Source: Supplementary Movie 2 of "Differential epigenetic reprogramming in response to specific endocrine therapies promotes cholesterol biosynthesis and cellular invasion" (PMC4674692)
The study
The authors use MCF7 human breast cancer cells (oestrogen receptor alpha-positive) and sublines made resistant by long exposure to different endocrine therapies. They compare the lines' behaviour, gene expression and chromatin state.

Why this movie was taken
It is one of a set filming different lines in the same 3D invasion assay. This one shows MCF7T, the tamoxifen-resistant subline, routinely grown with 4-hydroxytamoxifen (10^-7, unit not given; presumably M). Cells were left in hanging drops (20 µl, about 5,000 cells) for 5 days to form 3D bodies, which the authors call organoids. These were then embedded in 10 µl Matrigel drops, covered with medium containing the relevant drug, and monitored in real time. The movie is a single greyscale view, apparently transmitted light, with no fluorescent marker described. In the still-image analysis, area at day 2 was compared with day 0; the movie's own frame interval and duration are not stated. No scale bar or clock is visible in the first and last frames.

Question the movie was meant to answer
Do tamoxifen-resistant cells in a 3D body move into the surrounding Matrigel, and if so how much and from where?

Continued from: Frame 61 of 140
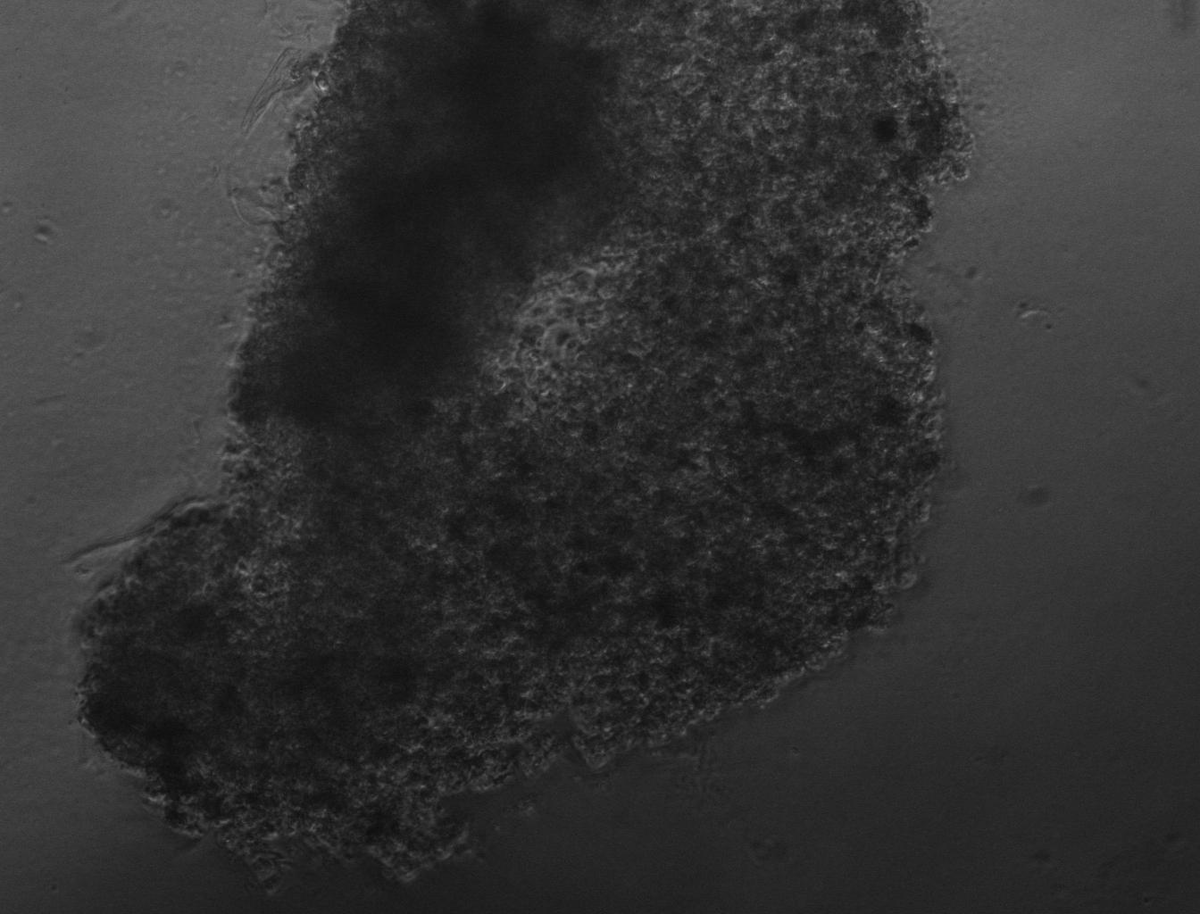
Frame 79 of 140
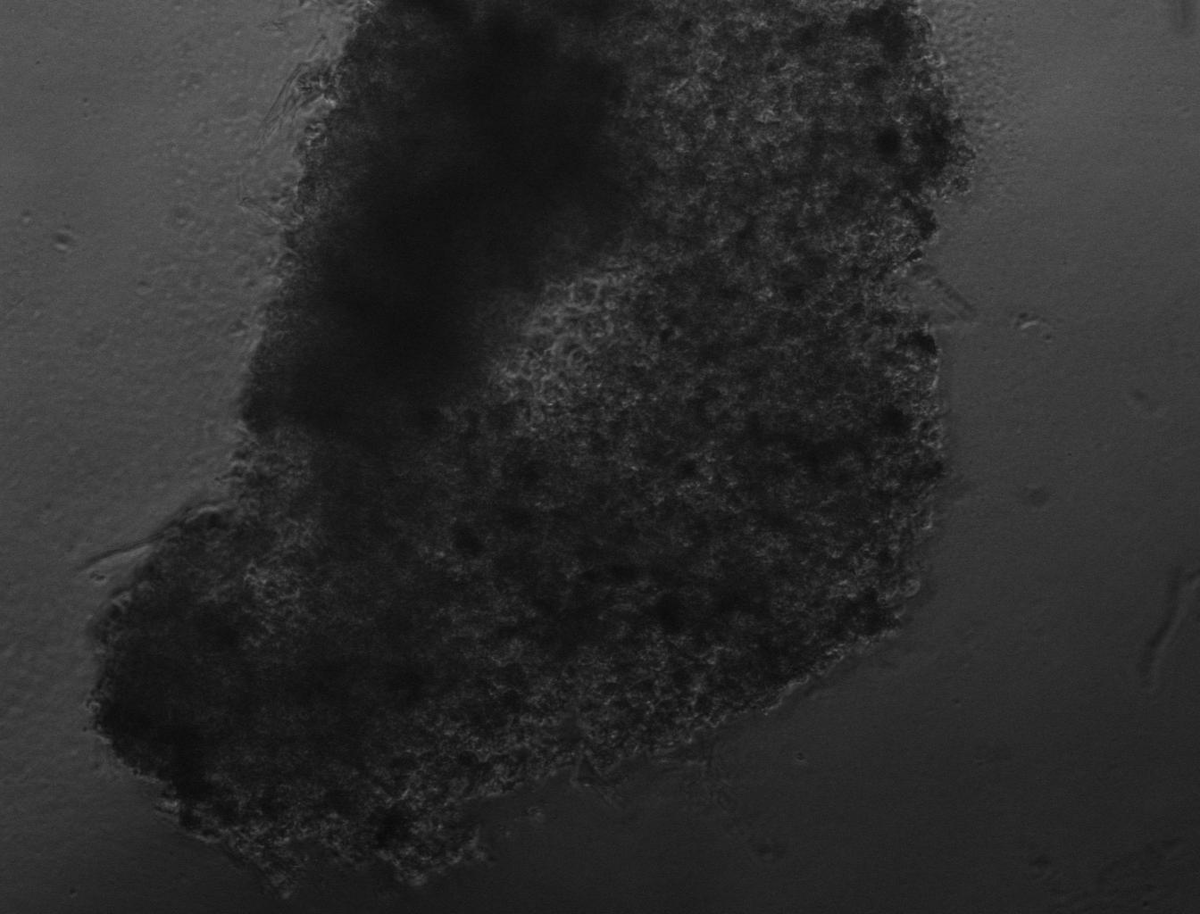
The aggregate hardly tightens now, and the movement is lopsided. The lower lobe and dense-lobe flank move slowly inward, while the far flank has stopped retreating and, if anything, edges outward. The body narrows by only about 1%, so most of this motion is sideways whole-body drift, along with the downward settling seen earlier.

Gel specks beyond the dense lobe move inward further than the nearby rim, while those beyond the far flank barely move, slightly toward the body. Uniform drift would not bring the two sides together this way. Specks far from the rim also travel as far as those close to it. A pull from rim cells should fade with distance, so this fits shrinkage of the whole gel better than local traction, although specks at different depths could mislead.

A few fine, straight lines appear at the far-flank notch and persist, becoming clearer. They could be tensed matrix, thin protrusions or lodged filaments; no cell bodies follow them. Other filaments in the gel come and go within a few frames. The upper-flank tufts look shorter or blurred, so sustained invasion is still not evident.

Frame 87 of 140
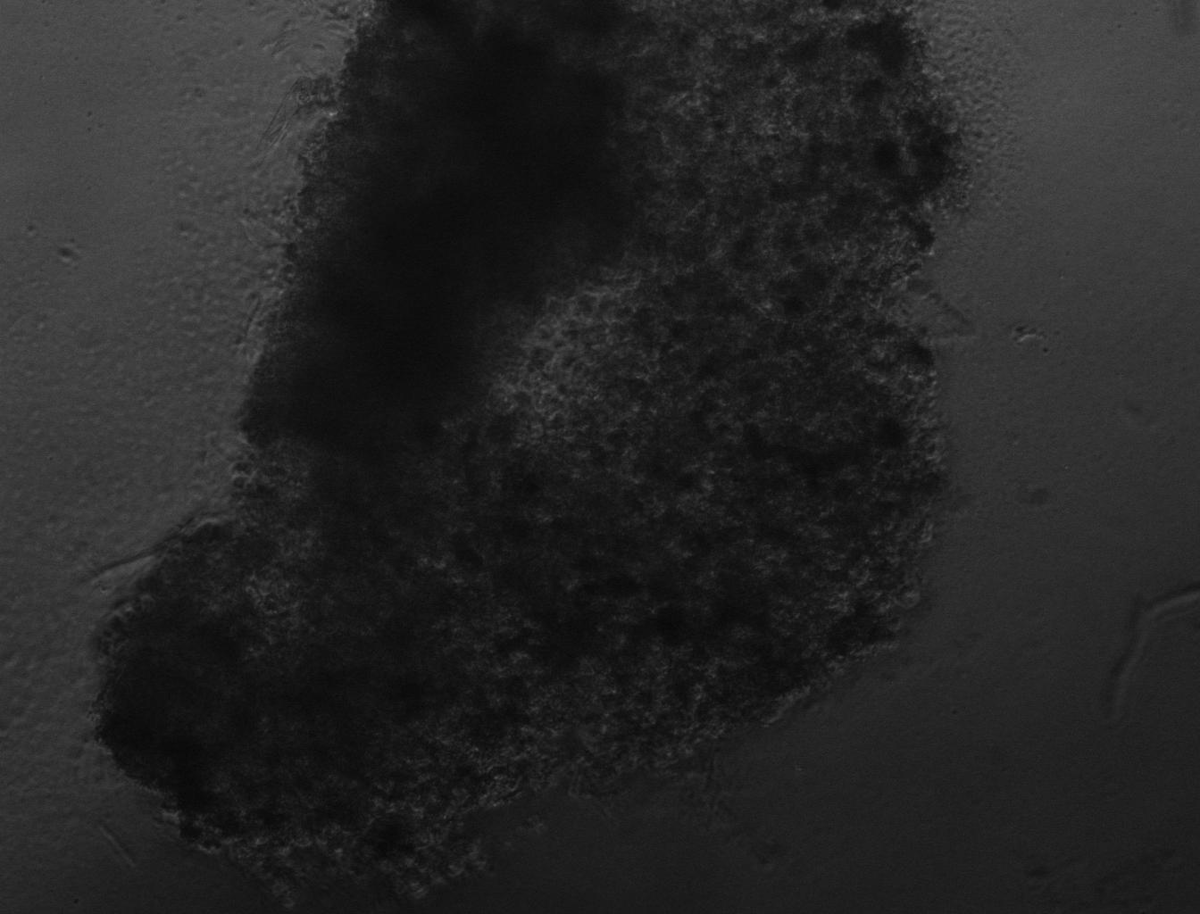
The aggregate is now being carried downward as a whole, with little change of shape. The pale patch, the dense lobe's lower corner, the far-flank notch, the lobe tip and the lower rim all descend by similar amounts, and the width hardly changes. Gel specks beside the dense lobe descend with them. Cells crawling or a tissue contracting would not move the tissue and its matrix together like this, so settling or stage movement is the likeliest cause, with at most slight residual compaction along the length.

A thin, straight rod appears in the gel beside the dense lobe, apparently changes angle and ends up against the rim. Arriving from outside, it fits a loose fibre or debris, not a protrusion growing from a cell. Some of the straight lines I treated as possible protrusions may have lodged this way, including those at the notch, which shift with nearby specks. No cell bodies visibly leave.

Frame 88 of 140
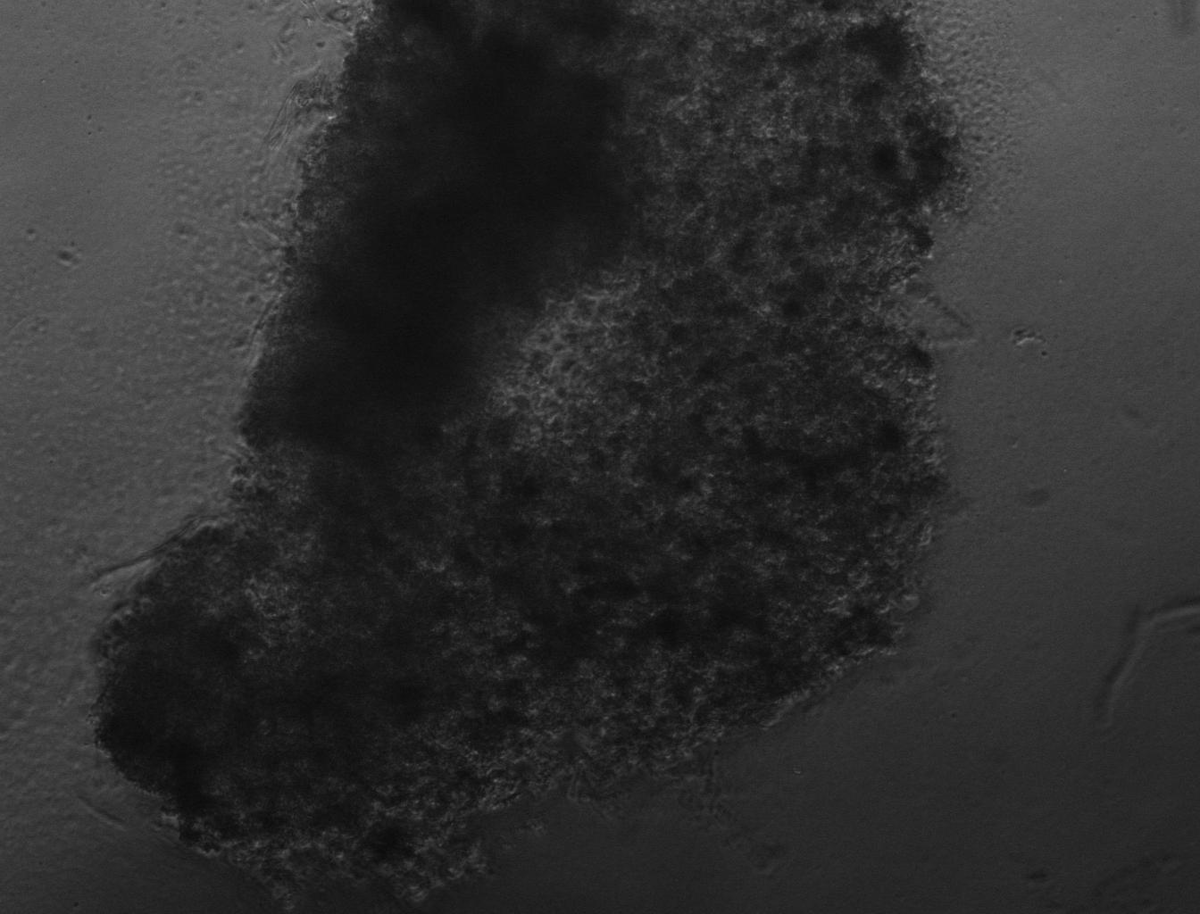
The tissue did not visibly change over this single step. The dense lobe's rim, the crease, the lower lobe's tip and the far-flank notch all keep their positions, as do the gel specks on both sides. Any continuing compaction is therefore too slow to detect from one frame to the next, as expected for gradual tightening of an adherent cell mass.

The gel beside the dense lobe brightens and the fine tufts and spikes along its flank and the lower rim look crisper. Rim cells have not moved with them, so this reflects illumination and a slight focus change, not new protrusions. By contrast, the thin line below the lower lobe changes position and curvature, and the curved line beyond the far flank shifts a little, while the nearby tissue stays still. Such independent movement again fits loose fibres or gel wrinkles better than cell processes. Rim cells stay packed, and none visibly enters the matrix.

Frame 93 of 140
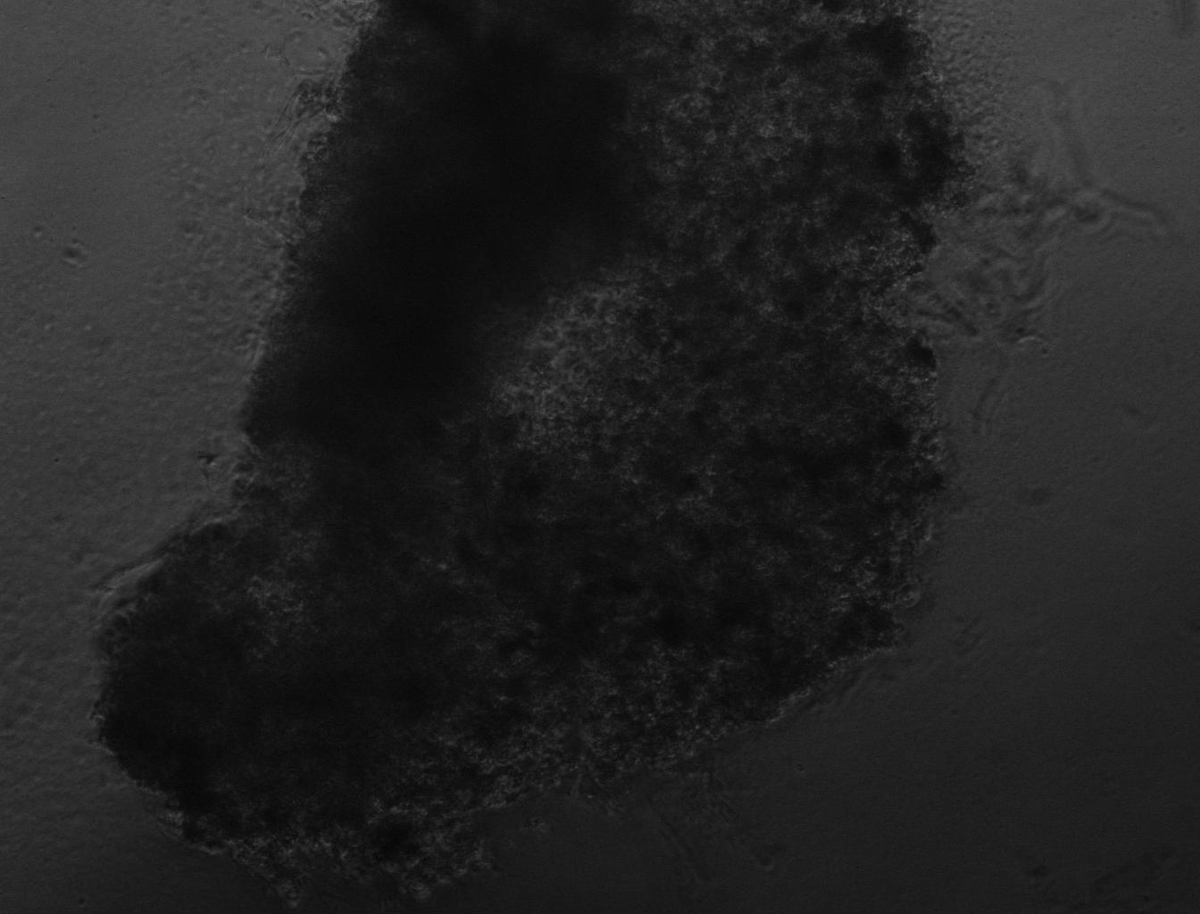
The cell mass barely changes, while a swarm of filaments passes through the space beyond its far flank. The dense lobe's lower corner and a nearby gel speck shift inward by very little, and the lobe tip and pale patch stay almost in place, so any compaction remains slow.

Short, curved filaments first appear scattered and detached from the tissue, become a dense tangle along the flank one frame later, then clear except for a branched cluster beside the far-flank notch. Invading cells would advance from the rim and stay connected to it; these arrive already formed and mostly leave, while the margin holds its position. They are therefore probably loose material carried in fluid, perhaps fibres or filamentous microbes, and the remaining cluster should not be scored as invasion. Gel wrinkles, which I suggested earlier, now seem less likely, because the specks there hardly move.

A small dark particle also appears at the crease, probably lodged debris. No rim cells visibly leave.

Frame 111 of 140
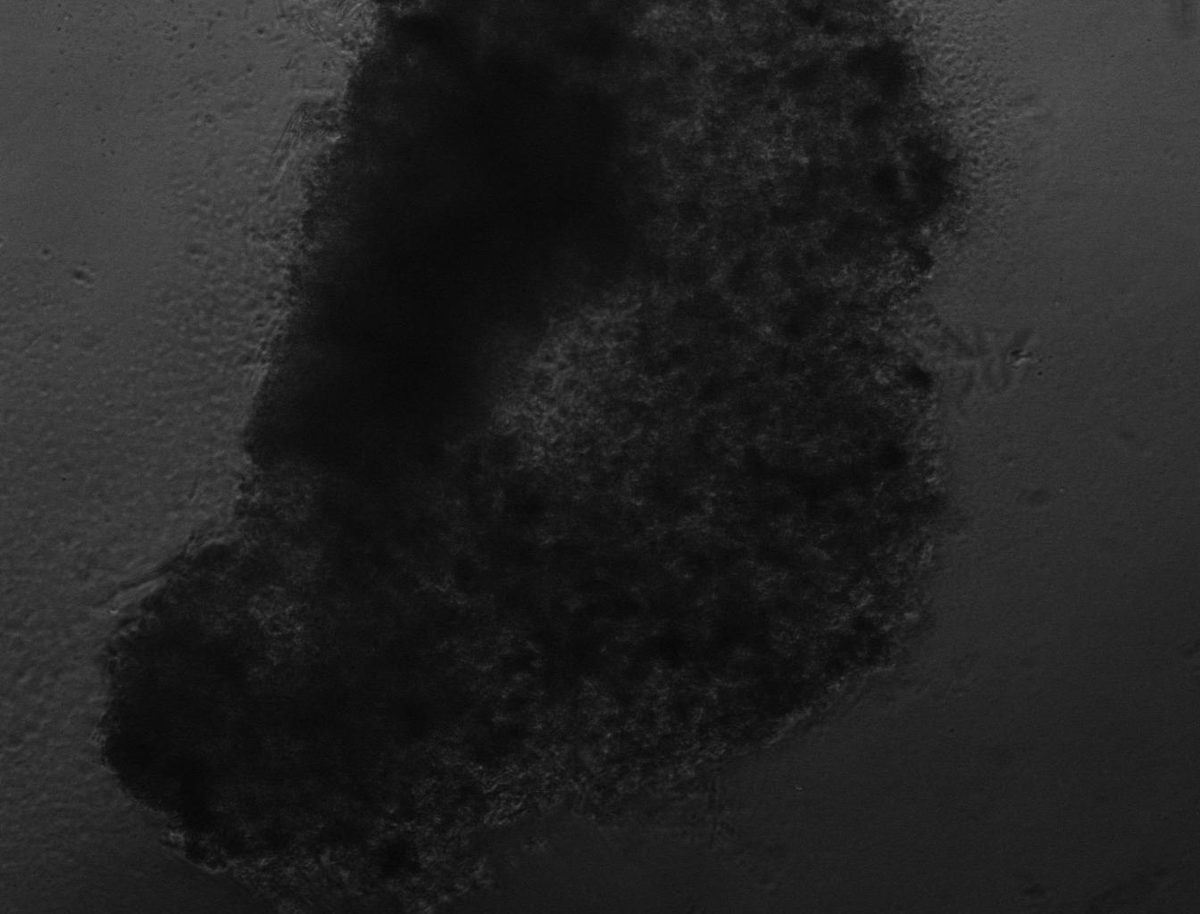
The body and its surrounding gel hold still at first and then sink together, with only slight further tightening. The dense lobe's corner, pale patch, far-flank notch, lower rim and gel specks on both sides all descend by similar amounts, mostly in the second half of the interval. That points to settling or stage drift rather than crawling. The lobe tip and specks on opposite sides still converge slightly, the gel again somewhat more than the tissue, which fits slow shrinkage of the gel with or without weak actomyosin tension.

Most loose filaments clear early. The group left beside the notch is replaced partway through by a different, more compact cluster gathered around a nearby speck, which then descends with it and so may be caught in the gel. The dark crease particle soon disappears, so it was not firmly lodged as I suggested. Fine lines on the upper dense-lobe flank sharpen as focus and brightness vary; they could be lodged filaments, protrusions or tensed matrix, but no cell bodies follow them. Net invasion is still not evident.

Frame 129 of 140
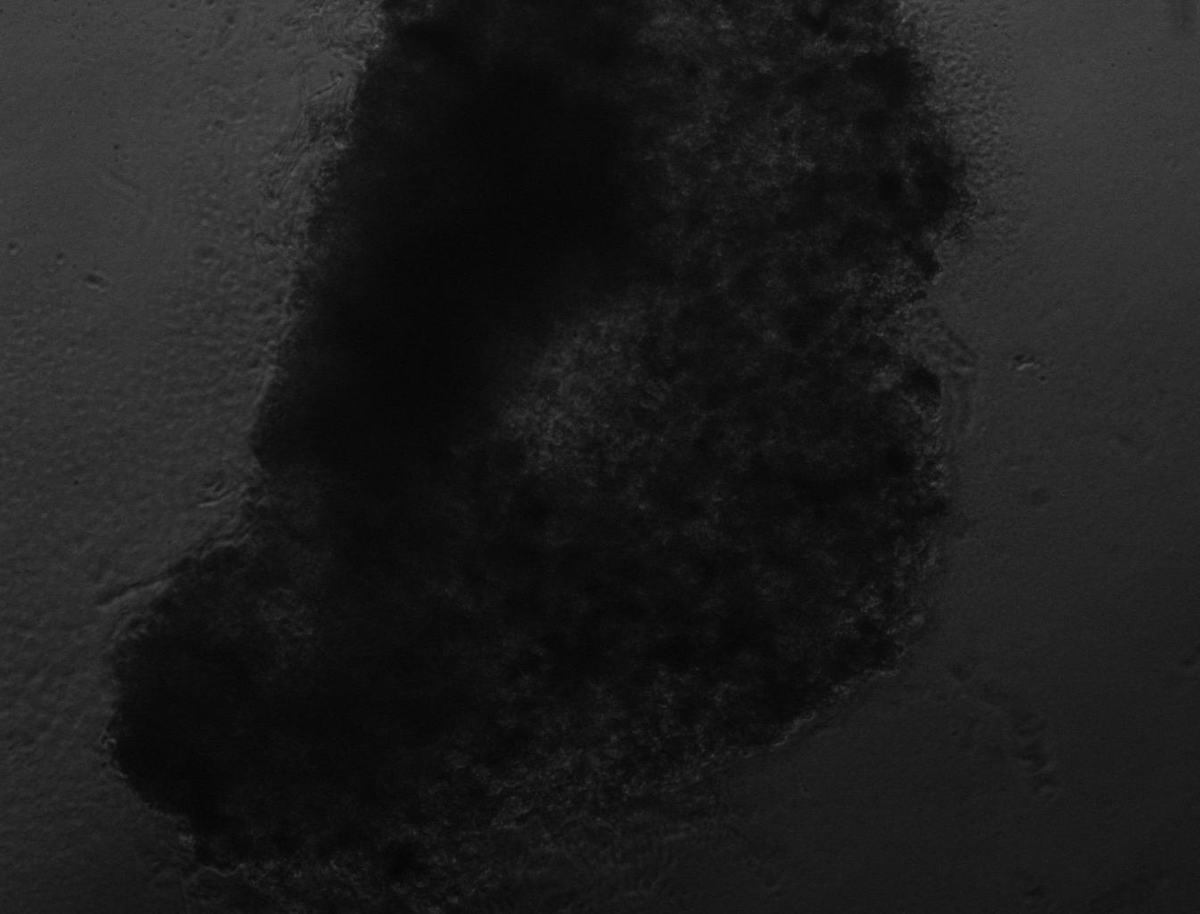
The body holds together without measurable tightening, while a second swarm of filaments sweeps along its lower rim. The dense-lobe flank and lower lobe tip edge inward, but the far flank edges outward almost as far, so this is mainly sideways drift. Tissue and gel also move up and then down again together, which must be stage or sample movement. Gel specks beside the dense lobe move inward further than the rim does, and the speck beyond the far flank barely moves. The gel is still shrinking slightly around a tissue that no longer yields.

Early in the interval filaments appear in the gel beyond the lower rim, and within a couple of frames they crowd against it and fill the gap below. Most then clear. A hazy, fibrous fringe is left along that rim and thickens; it was absent before the swarm, so gathered filaments are its likeliest source, though fine protrusions cannot be excluded. The cluster at the notch clears early, leaving its speck and the fine straight lines. Another filament appears by the crease, first straight, then curved, and shifts while nearby rim cells stay put.

No cell bodies or strands clearly advance from the rim.

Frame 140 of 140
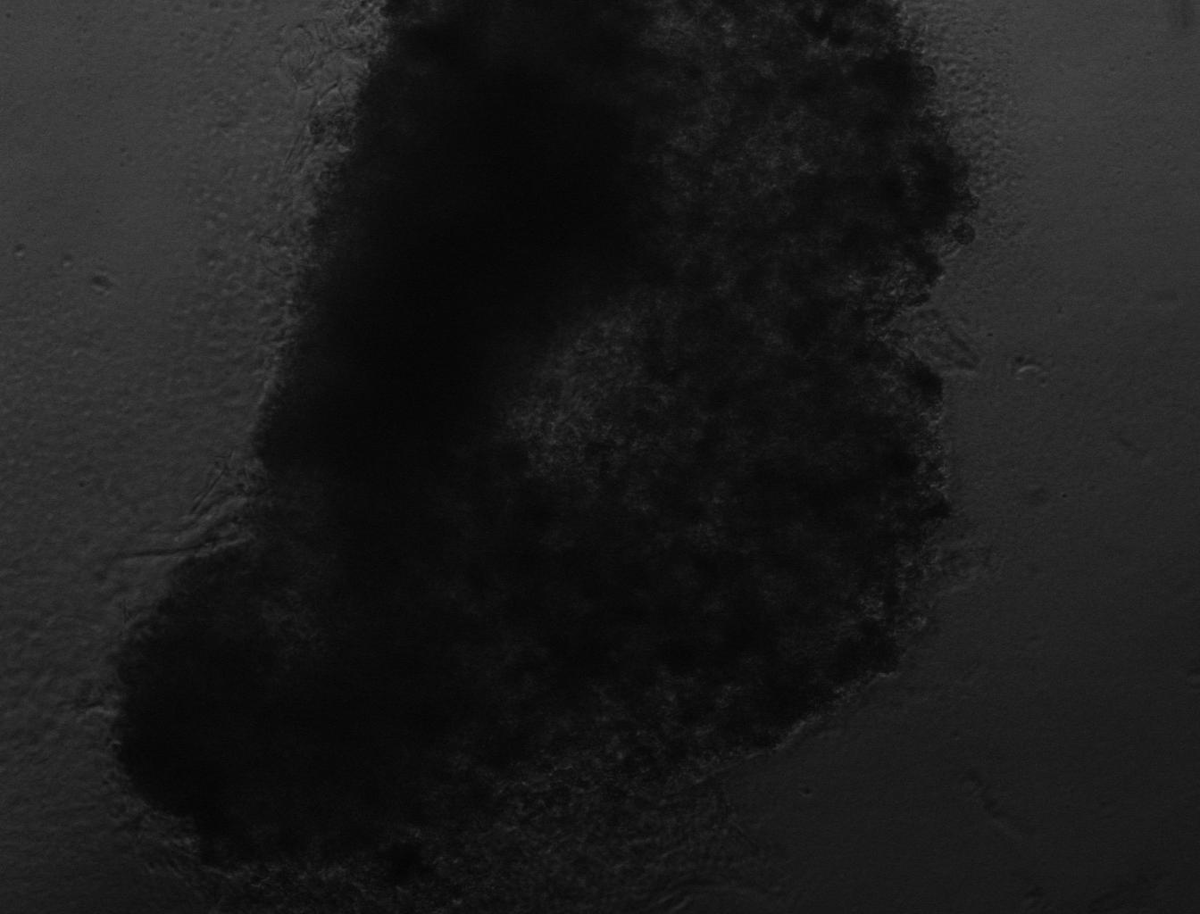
The tamoxifen-resistant body ends the movie still cohesive and almost unchanging in shape. The lobe tip and dense-lobe corner shift inward very slightly, gel specks beside them move farther, and the far flank edges outward while the speck beyond it stays put. Width therefore hardly changes, so this is mostly slight sideways drift with a little further shrinkage of the gel; tissue and gel also sink and rise together, as stage movement would make them.

A small rounded cell or fragment on the far flank above the notch fades and sharpens again as focus varies, still touching the rim. It could be dividing, being extruded or dying; its round shape does not suggest an elongated invader.

Filaments by the crease and notch keep rearranging, and one set along the dense-lobe flank comes and goes while the rim holds still, again fitting mobile material. The fibrous fringe below the lower rim thickens further and hides that edge.

Overall, the visible margin shows early bending and slow narrowing in a contracting gel, without clear collective strands or escaping cells. Fine protrusions in the hazy lower fringe, or invasion outside this focal plane or field, cannot be excluded.

